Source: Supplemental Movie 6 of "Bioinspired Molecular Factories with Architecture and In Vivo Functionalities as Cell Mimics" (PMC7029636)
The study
The authors load human HepG2 liver carcinoma cells with synthetic cargo, then chemically induce them to bud off giant plasma membrane vesicles, micrometre-sized compartments with the donor cell's membrane and cytosol and no nucleus. They test these as cell mimics.

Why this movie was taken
It follows polymersomes (hollow polymer nanovesicles, just under 0.2 µm across) in a vesicle preparation imaged by confocal microscopy. Red: sulforhodamine B dye loaded into the polymersomes. Green: Lck-GFP, a membrane protein made by the donor cells. The single panel is a software rendering: red balls presumably mark detected polymersomes, green patches the GFP signal, and coloured lines the tracks, probably coloured by time (a 'Time' label is visible). Frame interval and scale are not given; whether the sample was fresh or stored is unsure.

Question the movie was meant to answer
Where are the polymersomes relative to the GFP-marked membrane, and how, if at all, do they move over time?

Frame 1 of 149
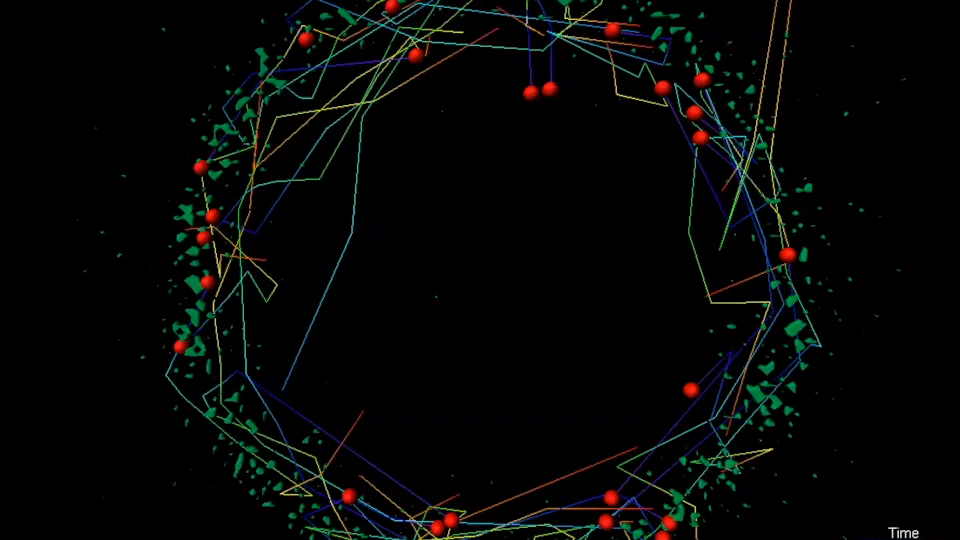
This is probably a single giant plasma membrane vesicle: a patch of HepG2 membrane that chemical treatment has blistered off its cortical actin, enclosing donor cytosol but no nucleus. Lck-GFP is anchored by its lipid tails to the cytosolic face of the membrane, so it marks the boundary. The polymersomes, loaded with sulforhodamine B, came from the donor cell, which normally takes such particles up into endosomes. In HeLa cells, polymersomes of the same polymer no longer overlapped endosome or lysosome markers after 24 h (PMC5859287), but whether these are free in the cytosol, still wrapped in endosomal membrane or stuck to the boundary is not known. With no motor transport expected, a free particle this small should diffuse, slowed by crowded cytosol and confined by the membrane; a tethered one should barely move. The movie tests which holds.

At this moment Lck-GFP outlines a roughly round boundary, cut off above and below by the field, its patchiness probably reflecting thresholding rather than true membrane domains. Most detected polymersomes lie within or just inside that band, a few sit further inward, and none lies nearer the centre than about 60% of the vesicle radius, suggesting association with the periphery or exclusion from the core. The tracks are already drawn, and many follow the rim over long distances, which argues against fixed tethering. However, their long straight steps could also come from sparse sampling or mistaken linking, as could the two running far outside the boundary.

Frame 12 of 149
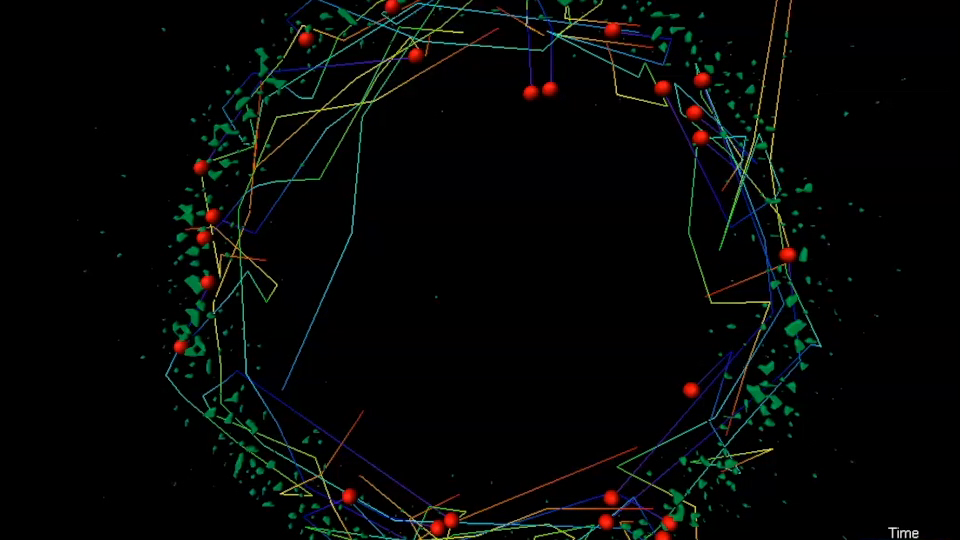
Neither the polymersomes nor the vesicle boundary visibly changed: every detected particle keeps its position and the Lck-GFP patches keep the same shapes. This stillness should not be read as tethering. Even if every polymersome were stuck, the thresholded membrane signal should vary at least slightly between separate acquisitions, through lateral diffusion of Lck-GFP, membrane undulation and detector noise. Because both signals are frozen together, the playback is probably holding one recorded time point.

The tracks support this, since each bends only a handful of times, as expected if the movie contains few time points, each shown for many frames. Between such samples a freely diffusing polymersome would have time to wander far, so the straight segments would join its endpoints rather than show its real path. The peripheral distribution therefore still stands as a single snapshot, and mobility remains untested until the particles step to new positions.

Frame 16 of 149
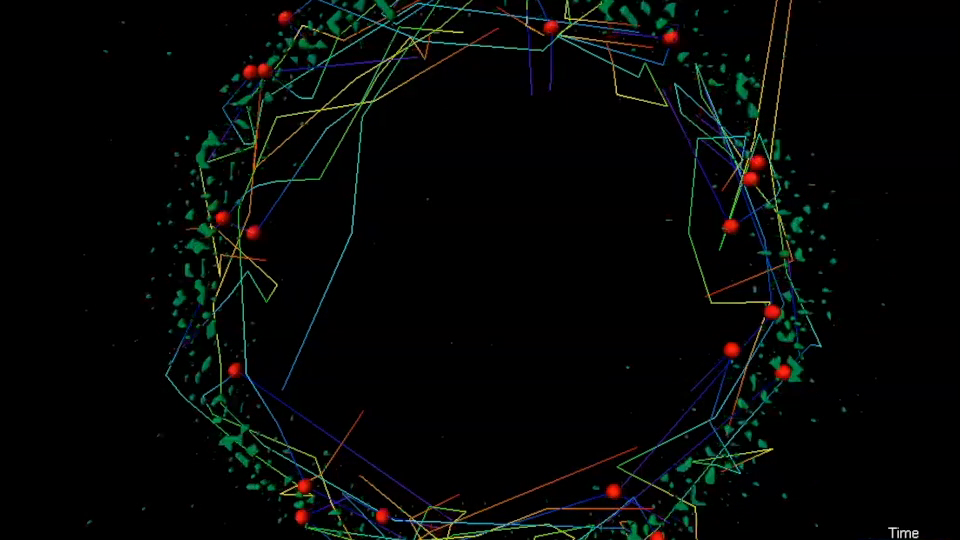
The polymersomes are mobile. Neighbouring particles have stepped to new places while the Lck-GFP boundary keeps its overall size and position, so this is not simply drift of the whole vesicle. The simultaneous step also confirms that the earlier stillness was one held time point. One linked particle moves inside the rim by roughly a quarter of the vesicle's diameter, and others appear to travel around the rim in opposite directions, which argues against rigid rotation if those links are right.

The population nevertheless stays peripheral: particles lie in or just inside the Lck-GFP band, and the core is again empty. Free diffusion throughout the lumen should put some particles there, so they are probably either sliding with a fluid membrane or diffusing in a shell around something that excludes them. Fewer are detected now, perhaps because some left the focal plane, which makes individual links uncertain. The reshuffled Lck-GFP patches fit a noisy threshold better than stable domains.

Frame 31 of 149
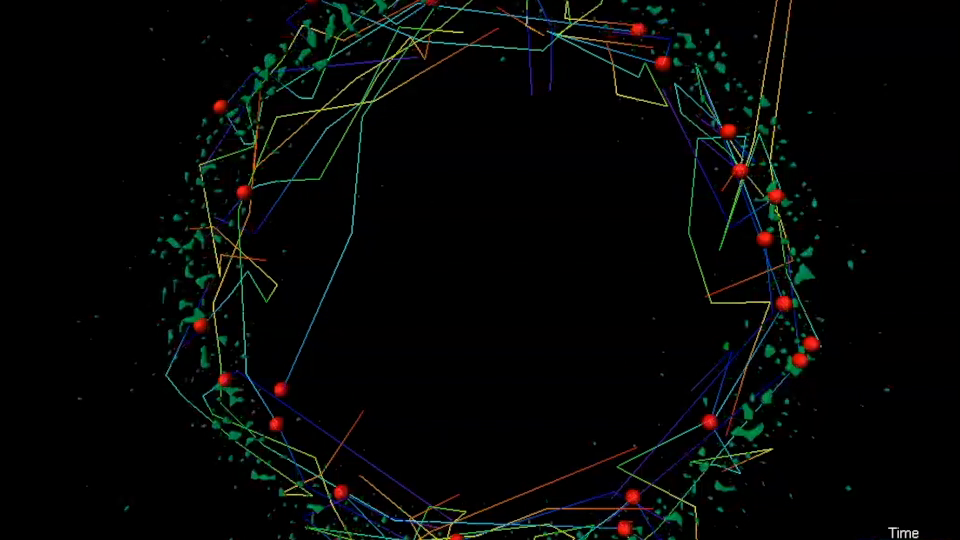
The polymersomes have moved again, all between one held time point and the next, and the vesicle boundary has not changed size or position. A third sample therefore shows the same distribution. The linked steps vary: one particle that sat inward of the rim apparently returned to the Lck-GFP band, while others seem to have shifted only slightly. Unequal steps with no shared direction fit thermal motion in a fluid environment better than flow or motor-driven transport, though slow sampling leaves identities uncertain.

The core stays empty although particles have had repeated chances to enter it, which strengthens the case for membrane association or an excluding interior. About 20 are detected, much as at the previous sample and still below the first 24, so it is too early to tell temporary disappearance from progressive loss. If this is a thin optical section, particles sliding over a curved membrane would enter and leave it, and the top and bottom of the vesicle also lie outside the field. One particle near the inner edge sits at the start of its track, consistent with such an arrival or a missed detection.

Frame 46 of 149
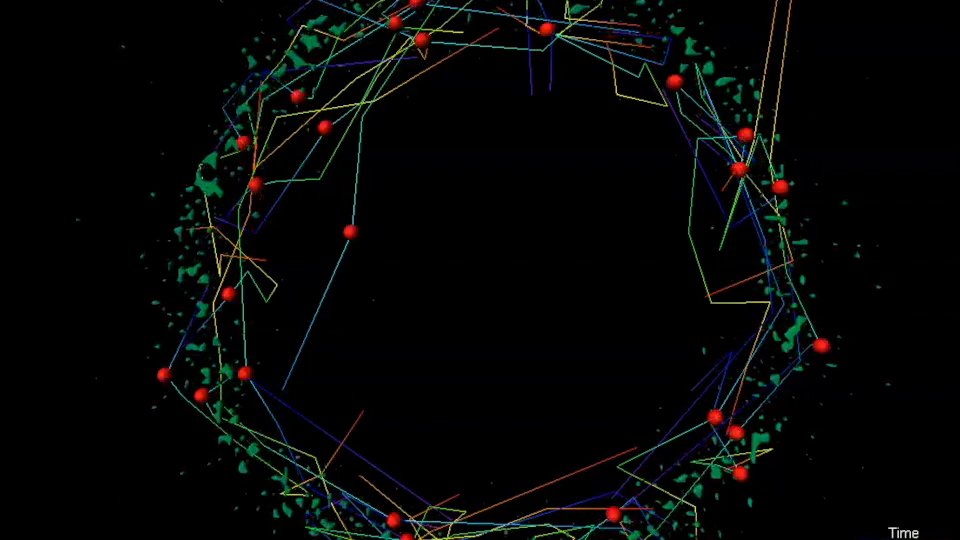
At least one polymersome has now left the peripheral zone. A particle that lay just inside the Lck-GFP band has apparently moved to about halfway between boundary and centre, and a second sits clear of the band. This weakens the earlier case for exclusion from the interior: part of the lumen looks accessible, although the central region is still empty. If the rendering projects some depth, however, the particle could instead be on membrane above or below the equator.

The population remains mixed. Two particles next to each other on one flank appear to have travelled a long way along the rim in the same direction, while a neighbour on the same flank has barely shifted. Since nearby particles differ so much, local differences in binding or crowding are possible, but chance unequal diffusive steps, or wrong links, could explain this too. A few particles sit at or beyond the outer edge of the band, so attachment to the vesicle's outside cannot be excluded. Detections are back to 24, as in the first sample, so the earlier fall was temporary and not progressive loss.

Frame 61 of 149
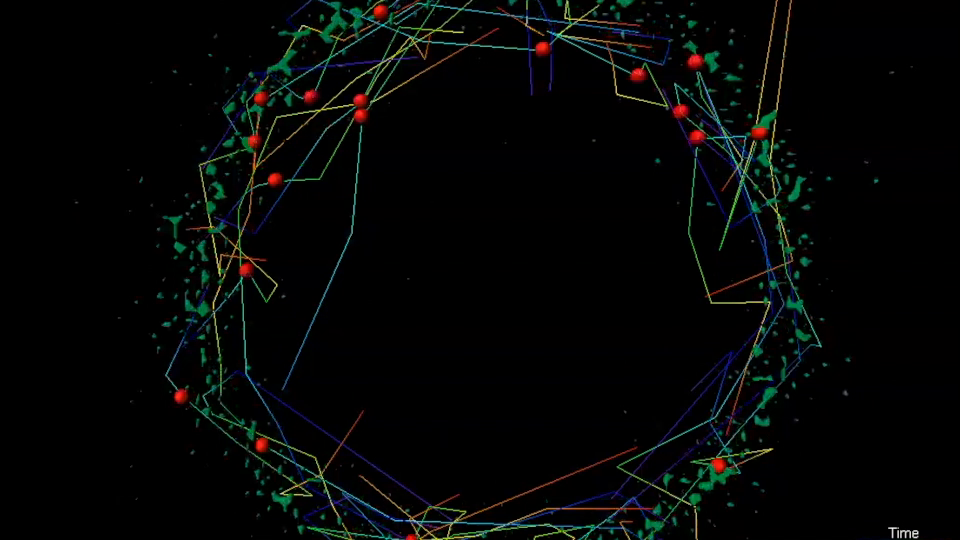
The polymersomes have taken another set of unequal steps, consistent with diffusion in a fluid setting and a weak preference for the periphery. The particle that had reached about halfway to the centre has, by its link, moved back outward only part of the way, to about 70% of the radius, beside a second particle that is also clear of the Lck-GFP band. On the opposite flank a particle has shifted inward from the band. This exchange in both directions argues against permanent attachment, though membrane sliding seen in projection or mistaken links could mimic it. The central region has stayed empty at each sampled step.

Detections have dropped from about two dozen to 18, all from the lower half of the vesicle, while the upper half holds steady. Since the previous dip recovered, these particles have probably left the optical section, slipped past the lower edge of the field or fallen below threshold. The boundary keeps its size and position, so nothing suggests that the vesicle ruptured or leaked them.

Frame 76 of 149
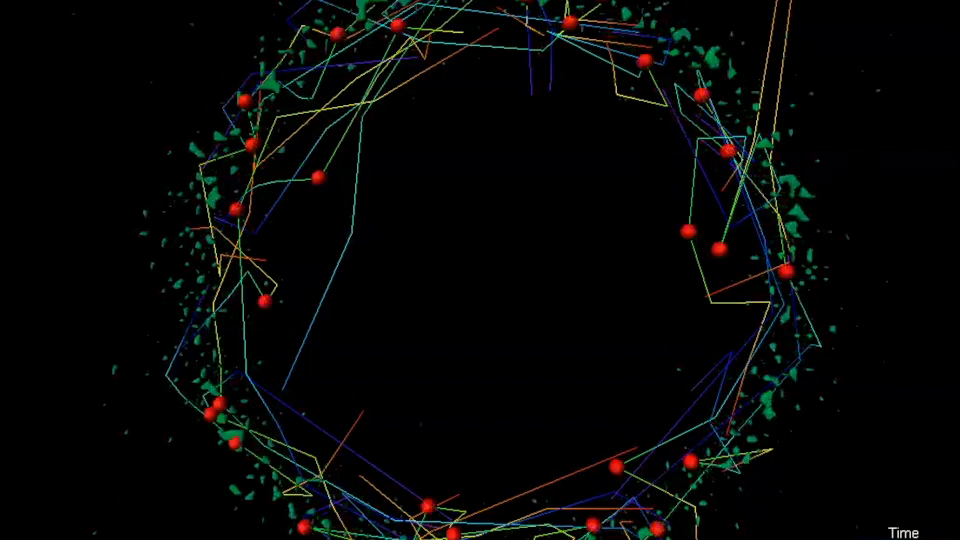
Polymersomes are still exchanging between the periphery and the outer lumen, and the recovery in the lower half supports temporary loss from the optical section, the field or detection. Detections rose from 18 to about two dozen, with most of the gain where particles had disappeared. Rupture or lasting leakage would not readily give this, and the Lck-GFP boundary again keeps its size and place.

On the right flank, one particle linked to the Lck-GFP band has moved well inside it, while a neighbour already inside has moved along the rim and further inward, to about 65% of the radius. Others close by shifted much less, and a particle on the opposite flank also moved inward. These unequal steps do not fit whole-vesicle rotation. They suit diffusion, perhaps with brief membrane contacts, although wrong links or membrane seen in projection remain possible. Several particles now sit clear of the band, yet none has reached the central region, so a central obstacle is still possible but unproven.

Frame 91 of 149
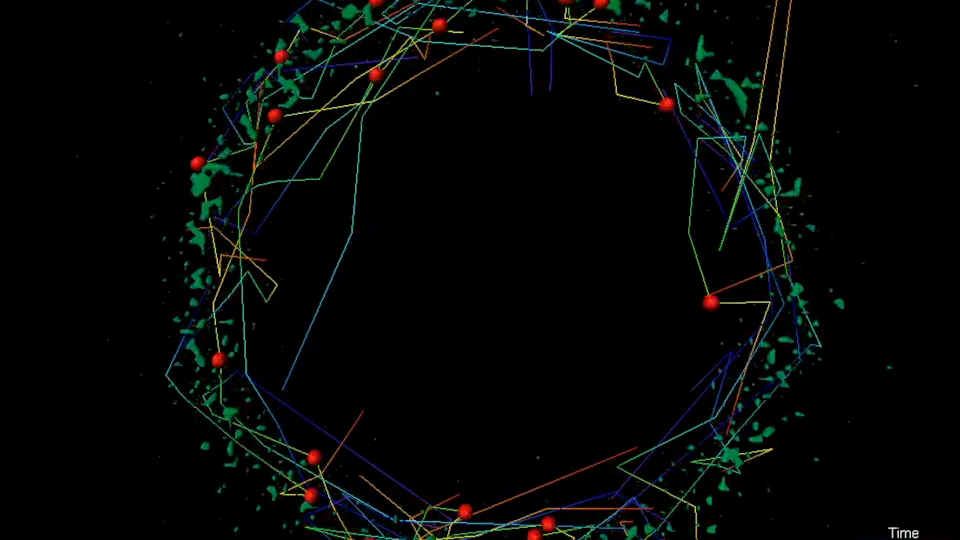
The polymersomes have again redistributed in one step, and their unequal moves still suit diffusion near the periphery. A particle that had just moved inward on the left flank is linked to a long move back toward the upper rim, though it remains inside the Lck-GFP band. On the opposite flank, another slides on roughly parallel to the band without rejoining it. By its links it has now been off the band for three samples, which suggests it is not bound there, unless it lies on membrane above or below the equator.

Detections fall from about two dozen to roughly 16, mostly on the right and lower-right flanks. The earlier dips recovered, so temporary loss from the optical section or the field is again more likely than leakage or steady bleaching, and the boundary holds its size. Sparse neighbours also make links less certain: one inner particle is not detected here, yet its track runs on to the band and then out past the boundary, the last stretch probably a wrong link rather than escape. The central region remains empty.

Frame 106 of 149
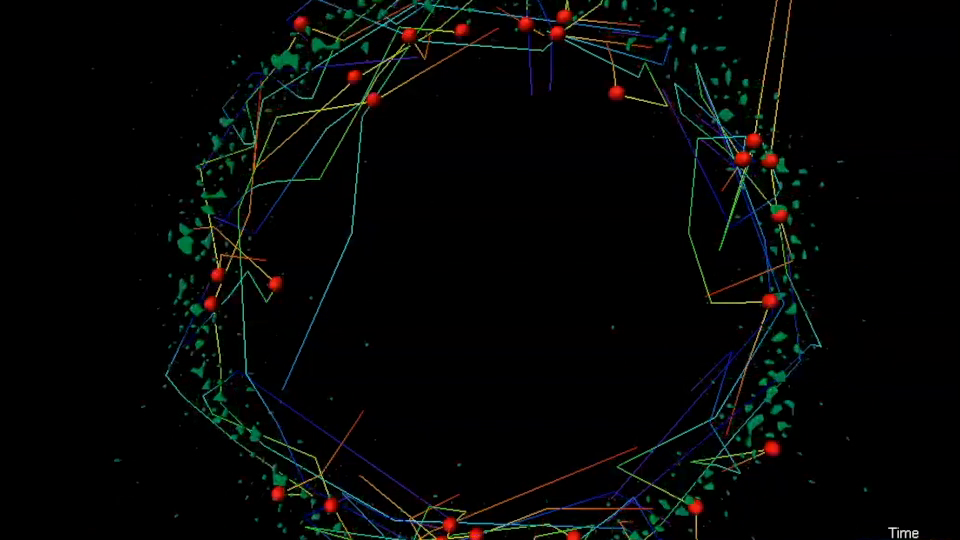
Polymersomes keep moving by unequal steps within the outer zone, and they are again visible on the flank that had emptied. Detections rise from about 16 to 25, with the right side going from one or two particles to a cluster beside the Lck-GFP band. This third recovery fits polymersomes crossing in and out of the optical section, the field or the threshold better than leakage or bleaching.

The particle that had stayed well inside the right band has, by its link, moved straight outward to the band's inner edge. If the link is right, excursions from the periphery are reversible, as expected for diffusion with weak or brief membrane contacts, though sliding over curved membrane seen in projection is still possible. On the left, one particle appears to have travelled down the rim while another moved up towards it, which again argues against rotation. Nearby, an inner particle reappears on a track that had no detected particle at the previous sample, so some links bridge gaps. The core remains empty, and the boundary is stable.

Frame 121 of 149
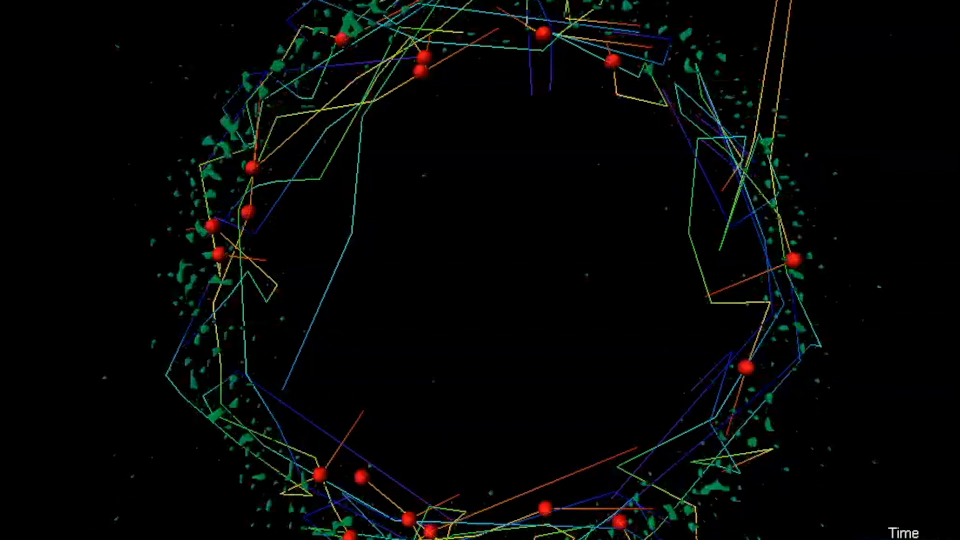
The polymersomes continue to exchange between the outer lumen and the periphery. The particle that had reappeared well inside the left flank is linked outward to the Lck-GFP band, while a neighbour near the band has moved up and slightly inward. Just beside them, another linked particle barely shifted, and a third apparently came a long way down the rim from above. Such mixed steps in one small region fit diffusion with brief membrane contacts, and again not rotation. On the right, the particle that had just reached the band has moved down along the rim and slightly inward.

Detections fall from 25 to 18, and the right-hand cluster is nearly gone. This fourth dip resembles the three that recovered, so shifting focus or threshold probably contributes alongside diffusion. Two tracks from that cluster run far beyond the boundary; wrong links seem likelier than escape, since the boundary shows no collapse. The core is still empty.

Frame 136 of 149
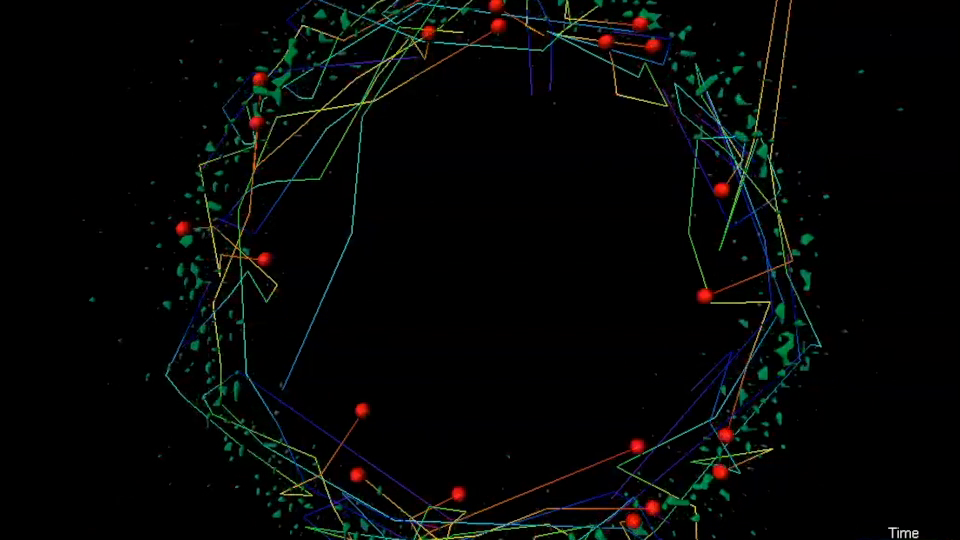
Polymersomes are still leaving and rejoining the periphery in this last visible set of steps, so they remain mobile rather than fixed to the membrane. On the right, one linked particle leaves the Lck-GFP band for the outer lumen, while the one that had been moving down the rim continues that way. On the left, two adjacent particles part, one moving inward and the other to the band's outer edge. On the lower left another is linked well inward, to about 64% of the radius, the deepest position in this sample. Near the bottom, one appears to move more than a third of the vesicle's diameter, though so long a link may join two different particles.

The inward-moving right particle stops almost where a different track sat earlier. This could be chance, a local feature or a swapped identity.

The total rises only slightly, from 18 to 20, but the right half doubles from 6 to 12 while the left half falls from 12 to 8, so particles again reappear where they had vanished. Tracks seem to end at these particles, so this is probably the final sample. With the core empty throughout, weak membrane association and an excluding interior, or membrane seen in projection, remain unresolved.

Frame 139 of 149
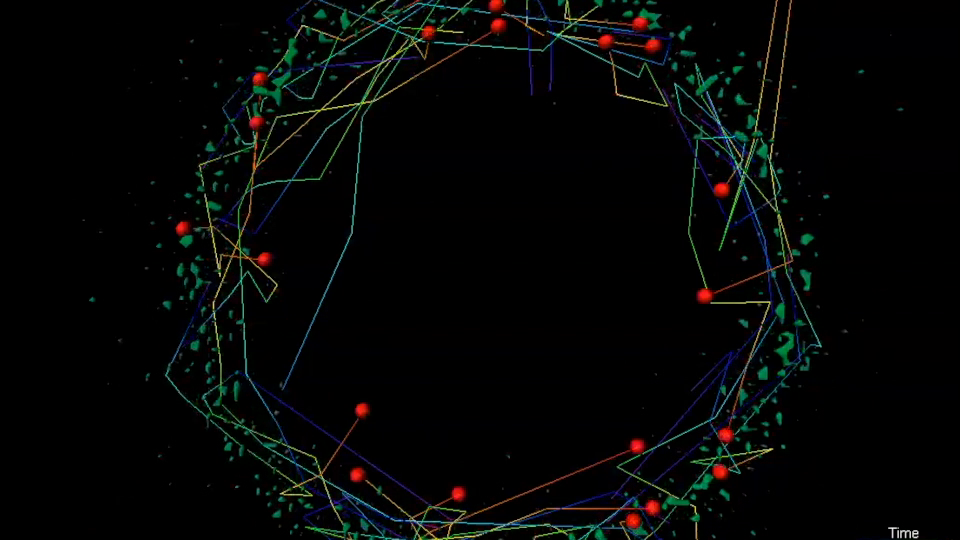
Neither the polymersomes nor the vesicle boundary visibly changed: all 20 or so detected particles and the Lck-GFP patches stay in place. As in the earlier pauses, both signals are frozen together, so this is the same recorded time point still being shown and not polymersomes becoming tethered.

The segments reaching these particles lie at the late end of the apparent time code, and each earlier sample was held for about 15 frames. Both support this being the last sample, giving about ten in all. The final arrangement still has most polymersomes in or just inside the Lck-GFP band, a few in the outer lumen and none in the centre. The earlier steps show that the particles were mobile, probably by diffusion, but a held sample adds no evidence on whether weak membrane contact, an excluding interior or projected membrane keeps them peripheral.

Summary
This is probably one giant plasma membrane vesicle from a HepG2 cell, with Lck-GFP marking its membrane and dye-loaded polymersomes inherited from the donor. Without a nucleus, and probably without organised motor transport, particle movement should be mainly thermal, limited by crowding, membrane contact and the boundary. No interval is given, so I use frame numbers; ten recorded samples were each held for about 15 frames. The field cuts off the top and bottom of the vesicle.

From frame 1 most polymersomes lay in or just inside the Lck-GFP band. They had stepped by frame 16 and kept redistributing, by their links in unequal steps in both directions around the rim. Some reached the outer lumen (frames 46, 76 and 136) and, by their links, returned to the periphery (frames 106 and 121); the one that went deepest had come only part of the way back by frame 61. Detections varied between about 16 and 25, recovering at frames 46, 76 and 106, which fits passage through focus, field or threshold better than leakage. The boundary stayed stable and the core empty. Frames 136 and 139 show the last sample.

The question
Partly answered. The polymersomes are mainly peripheral: of about 205 detections over ten samples, the median lies at 0.91 of the vesicle radius, one reaches half the radius (frame 46) and none lies nearer the centre. The population rearranges between samples while the boundary stays put, and no single rotation superimposes successive arrangements better than chance, so it is not simply vesicle drift or rigid rotation. Successive arrangements are only slightly more alike than samples taken in shuffled order, so there is some continuity, but individual tracks, and the excursions and returns read from them, are uncertain. Diffusion with weak or brief membrane contact is the likeliest reading, but it is not demonstrated, and without a scale or interval no diffusion coefficient follows. The movie does not show whether particles are membrane-bound, enclosed in endosomal membrane or free. The order of the neighbouring files suggests this is the supplement's Movie S5 (tracking), not the stored sample of S6, but that does not prove the vesicle was fresh.

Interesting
1. The core stays empty, although a uniformly filled section should place at least a quarter of detections within half the radius. Other vesicles of the study, shown as ordinary confocal images, agree: polymersomes sit at the rim in file Movies 4 and 8, and in Movie 8 soluble GFP fills the lumen evenly to the centre, which argues against a large obstacle there, at least for proteins. Some vesicles in Movie 3 carry liposomes deep in the lumen, so nanovesicles are not always kept out. Membrane affinity is therefore the better guess, though not shown in this vesicle. Raw z-stacks with a cytosolic dye and inert beads of similar size in one vesicle would test it.

2. Particles leave the Lck-GFP band and seem to return (right flank, frames 61 to 106), while close neighbours differ in step length. This could mean reversible binding, or a mixture of free and endosome-wrapped polymersomes. Confidence is low because links may be wrong. Faster 3D tracking, with an endosomal marker, would measure dwell times and mobility classes.

3. Lck-GFP fragments fill a broad band, and some polymersomes sit at or beyond its outer edge (frames 46 and 139). Membrane undulation, small attached vesicles or cargo on the outside are possible, and free polymersomes outside vesicles do appear in file Movies 4 and 8, but thresholding or projection could produce the same picture. Confidence is low. Unthresholded images, and a quencher that cannot cross the membrane, would test this.

